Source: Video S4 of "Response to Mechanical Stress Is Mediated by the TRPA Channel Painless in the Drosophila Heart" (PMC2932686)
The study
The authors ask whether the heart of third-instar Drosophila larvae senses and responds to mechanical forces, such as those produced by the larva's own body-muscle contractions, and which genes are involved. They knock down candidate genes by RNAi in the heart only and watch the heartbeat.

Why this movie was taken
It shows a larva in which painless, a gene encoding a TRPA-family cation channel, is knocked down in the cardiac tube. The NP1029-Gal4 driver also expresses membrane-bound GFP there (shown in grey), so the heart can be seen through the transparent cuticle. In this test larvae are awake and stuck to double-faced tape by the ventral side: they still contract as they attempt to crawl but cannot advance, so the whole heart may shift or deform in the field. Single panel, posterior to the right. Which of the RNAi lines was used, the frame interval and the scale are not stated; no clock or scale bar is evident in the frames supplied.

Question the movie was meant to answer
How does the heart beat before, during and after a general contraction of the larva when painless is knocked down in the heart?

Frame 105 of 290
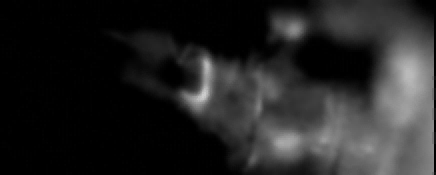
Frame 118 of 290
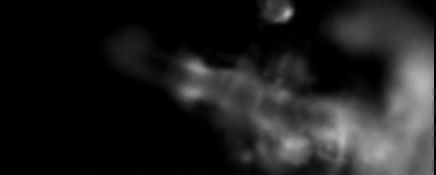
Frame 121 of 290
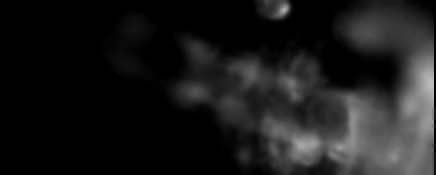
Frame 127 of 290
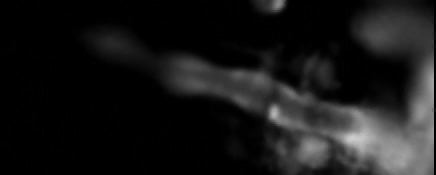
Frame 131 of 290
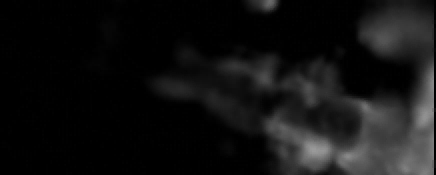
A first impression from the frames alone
Beat slowing outlasts peak shortening and is deepest during release. The notes' systoles show about 5.1-frame intervals before load, 6-7 while the heart is most folded (frames 55-103), then 7.5 to just over 8 at frames 103-127. By then the bend is opening: the thick-rimmed band becomes two separate wall spots by frame 116 and the tube is nearly straight at frame 127. The interval returns to five only near frame 164. Rate therefore does not follow instantaneous shortening; it shows hysteresis or delay. Possible causes are a slow second messenger or ion load in the myocytes, sensitivity to re-stretch, delayed neural or hormonal input, or a delayed response to the second body movement at frames 90-100. This slow, graded component remains in a painless-knockdown heart, so it may be separable from the arrest tested by the study.

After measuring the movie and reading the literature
Larval heart stays slow while body re-lengthens
In one fly larva with reduced levels of the force-sensing channel Painless in its heart, a single body contraction slowed the heartbeat most while the body was already re-lengthening; the cause is untested, and a painless mutant larva slowed only slightly.

What cannot be shown comes first. The lag rests on one contraction of one RNAi larva, and its cause is untested. The needed tests (repeated contractions, matched loads, whole heart in view, both RNAi lines against strong mutants) cannot be run on these movies.

When a tethered larva contracts, its heart normally slows and stops in diastole; the source paper attributes this to the channel Painless. In Video S4 painless is knocked down in the heart, and the paper says the rhythm stays regular. The heart does keep beating, but not regularly.

Beats are 5.1 frames apart at rest, lengthen to 6-7 as the body shortens, reach 8.4 between frames 119 and 127, and return to 5.1 by about frame 164. Frame viewing supports each systole. Two image regions agree and the systolic pulse keeps its width, so diastole lengthens.

Landmarks beside the heart give a local length. It is shortest at frames 90-102, later than first reported, and still 75-90% shortened at 105-118. The slowest beat falls when half the shortening is released; 6.5-6.7-frame intervals persist when about a tenth remains. Alignment is best at a 20-frame lag (r 0.94, against 0.68 without lag; 12 beats). Against this, one early beat at similar length already takes 7.6 frames, so the loop is narrow there.

The one pain4 larva (S5) slows only from 4.8 to 5.6 frames, without evident delay. Knockdown is incomplete: Table 1 shows RNAi hearts still arrest under pressure while mutant hearts do not. I favour a graded remnant of the Painless response (about 0.45). Slow return is seen after arrest in the rescue S6, but S1 regains near-normal intervals within one or two beats, S3 and S6 end above their starting rate, and the paper reports a raised rate after arrest. These weaken the idea that slow recovery is general.

The main rival is geometric (about 0.30): an unseen posterior segment may be loaded later than the tracked one. Displacement does not drive the interval in this record, but off-field segments could not be measured. A separate slow pathway (about 0.15) is not excluded, since pain4 keeps a mild slowing.

Figure 2C-a plots this movie with visibly wider beats during motion, yet its legend says regular. Slowing under load is known from this paper and lengthened diastole from adult hearts (PMC9515499). Left as new is only the measured irregularity and the lagged loop in one contraction, not found in five searches.

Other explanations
1. No true lag: the sensing or pacing segment lies outside the tracked stretch and is loaded later by the travelling contraction. For: landmarks are pushed furthest to the posterior edge at about frames 130-134, soon after the slowest beat, and the heart runs out of the field posteriorly. Against: displacement does not follow interval at zero lag (r=-0.27) and reaches r=0.60 only when displacement comes 15 frames after the interval. Off-field segments were not measurable. About 0.30.
2. A slow painless-independent pathway (second messenger, ion load, neural or hormonal input). For: a mild slowing of about 17% remains in the one pain4 larva. Against: most of the effect is missing there and it is not late. About 0.15.
3. Response to re-stretch. For: the slowest beat coincides with fast re-lengthening (frames 118-134). Against: slowing is already about 40% on the plateau before release. About 0.06.
4. Artefact (tilt, focus, missed beats, frame rate). Against: systoles seen by eye, two regions agree, pulse width constant, no duplicate frames; mean brightness, a second indicator, falls to 0.40 of its peak at frame 123, 0.09 at 138 and 0.02 at 144. Tilt may still distort the length curve. About 0.04.

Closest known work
Nearest: PMC2932686 (opened, source paper). Same: load-induced slowing, gradual recovery after pressure, partial response in RNAi. Differs: calls this movie's rhythm regular and gives no length-rate relation. PMC9515499 (opened, selected passages): in adult hearts hypotonic stress lengthens the diastolic interval in controls and Piezo loss leads to diastolic arrest; it suggests further mechanosensitive channels. Same: lengthened diastole under mechanical stress. Differs: adult, dissected, no loading-unloading loop. PMC7825143 and PMC6789470: not opened, seen only in search results; larval heart rate under TrpA1/temperature or chloride manipulation. What is left as new: the measured irregularity and the lagged length-rate loop in one painless-RNAi contraction. Five searches returned no title or abstract describing it.

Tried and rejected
Missed or false beats: the automatic signal misread frames 45-62 of S4; the S5 principal-component signal gave a false 13.5-frame gap and its middle region a false 10.7, which whole-field and posterior brightness resolve into 5.0-5.6-frame beats. Frame-rate change: rejected, systolic width constant. Posterior displacement as instant driver: not supported (r=-0.27), though an off-field segment is not excluded. The automatic intervals inside the S3, S1 and S6 arrests are not real beats and were not used. S3 length from brightness extent is noisy and was used only roughly. Length was not measured in S5, S6 or S1.

